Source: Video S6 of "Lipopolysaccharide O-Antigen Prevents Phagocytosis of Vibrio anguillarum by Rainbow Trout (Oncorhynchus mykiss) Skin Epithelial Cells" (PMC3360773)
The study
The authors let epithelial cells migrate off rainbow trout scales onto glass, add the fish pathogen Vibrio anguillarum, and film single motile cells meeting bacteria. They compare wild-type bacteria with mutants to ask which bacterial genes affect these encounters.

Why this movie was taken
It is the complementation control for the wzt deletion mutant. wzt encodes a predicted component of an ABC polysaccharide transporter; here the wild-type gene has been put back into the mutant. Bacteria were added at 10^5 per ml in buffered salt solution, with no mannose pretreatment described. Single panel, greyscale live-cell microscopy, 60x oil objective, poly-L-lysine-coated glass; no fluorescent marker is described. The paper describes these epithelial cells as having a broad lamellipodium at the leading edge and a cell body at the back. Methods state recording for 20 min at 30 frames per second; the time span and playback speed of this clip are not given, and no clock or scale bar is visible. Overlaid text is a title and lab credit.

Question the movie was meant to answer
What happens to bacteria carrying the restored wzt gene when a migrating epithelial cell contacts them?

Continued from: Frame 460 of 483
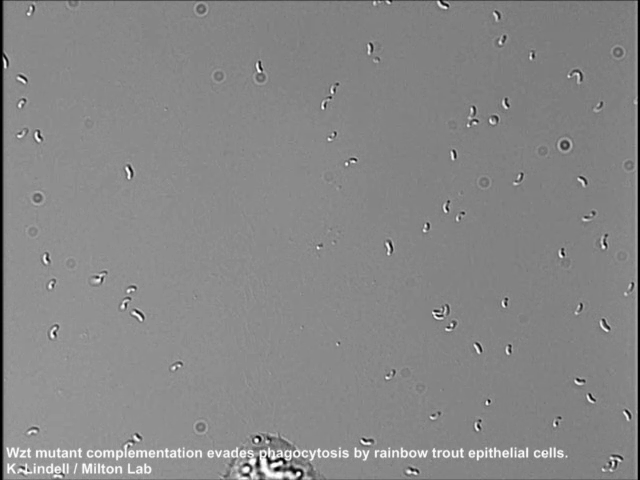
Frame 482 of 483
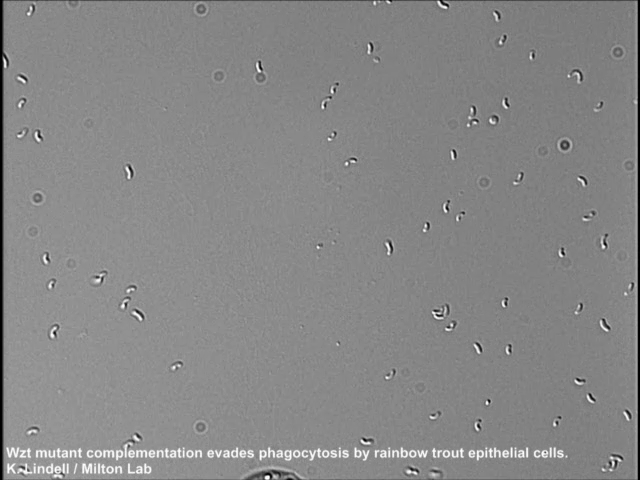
The keratocyte finishes leaving the field, pulling its rear forward by about two more bacterial lengths at a fairly steady pace. The tail stays domed and its margin becomes smoother, with few fibres still visible, so the last rear adhesions in view have probably released and membrane tension now evens out the edge. The front is out of sight, so this stretch adds no test of uptake.

Behind the cell, the lane stays almost free of rods, and neighbouring rods keep their positions and orientations. Bacteria knocked off there have not resettled in it. Some faint remnants on the glass fade while a few compact specks persist, perhaps because thin membrane scraps detach more readily than adhesion residue.

Late on, a blurred body appears beside a stationary rod to one side of the cell and barely moves. It is probably a bacterium just above the glass, but it cannot be traced to any contacted rod. The evidence for evasion is therefore unchanged.

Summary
The keratocyte crawls by extending a thin lamellipodium, probably through actin assembly, while its body and rear follow, probably by myosin contraction against adhesions that release unevenly. The clip's real time is unknown, so I give frames. It entered the lawn of mostly glass-attached Vibrio (frames 1–30) and dislodged rods on contact, some leaving as brief blurred streaks (30–91). One rod was lifted over the sheet, escaped and resettled (91–128). Another darted off ahead of the front, and one locally held back the margin before disappearing (157–205). The cell then lost its smooth front, spread sideways lobes and withdrew centrally, while its wing dislodged the resettled rod a second time (205–254). The same front then recovered (254–287). A further rod escaped beside the wing and settled (254–313). The cell polarised into a fan with a narrowing tail (313–336), and another rod very probably left along a long path (355–377). It then became compact and left the field (377–482), leaving a lane almost free of rods. Vesicles shuffled throughout, but none could be traced to a captured bacterium.

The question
Bacteria with wzt restored are knocked off the glass on contact, and none is seen being internalised. The movie answers this partly. The best evidence is three rods followed away from the cell: frames 91–128, 254–313, and 355–377, the last linked by timing. Several more vanished from the margin just as a blurred streak or body appeared outside the contact site (54–55, 121–122, 160, 200, 233, 235, 360–361), so release is probable for most of these too. One rod was contacted and left in place as the front withdrew (205–254). No phagocytic cup or inward transport was seen. In the paper's movie of the wzt deletion mutant, by contrast, contacted rods stay in focus on the sheet and come to lie at the cell body as it advances. Still, some rods here vanished with unseen fates (for example at 279), and the last contacts occurred as the front left view. With one cell per movie, evasion is supported and the contrast fits a role for Wzt, but does not measure it.

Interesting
1. Two escaped rods returned to focus and stayed put, one until the wing dislodged it again and the other through frame 482. Contact may therefore release bacteria that re-attach. How they travel is mixed: the slow departures share one heading and speed with a particle that never touched the cell, so a current probably carried them, while fast streaks in other directions are probably swimming. I am confident of resettlement, moderately of the current. Test with flagellar-motor mutants, a viability dye and tracer beads to measure flow.

2. An anchored rod indented the margin, which smoothed once the rod vanished (157–205). Lifting may therefore reflect a contest between membrane force and glass adhesion, not only surface chemistry. Confidence is moderate, as early wrapping is possible. Test by varying polylysine, using inert rod-shaped particles, and imaging labelled membrane and actin.

3. The front collapsed while lobes spread sideways, then recovered (205–287). This could be spontaneous competition between protrusions or a response to bacterial contact. The event is clear, but its cause is unknown; the rod at the front is only a coincidence so far. Test by comparing how often this happens with and without bacteria, with live actin and myosin reporters.

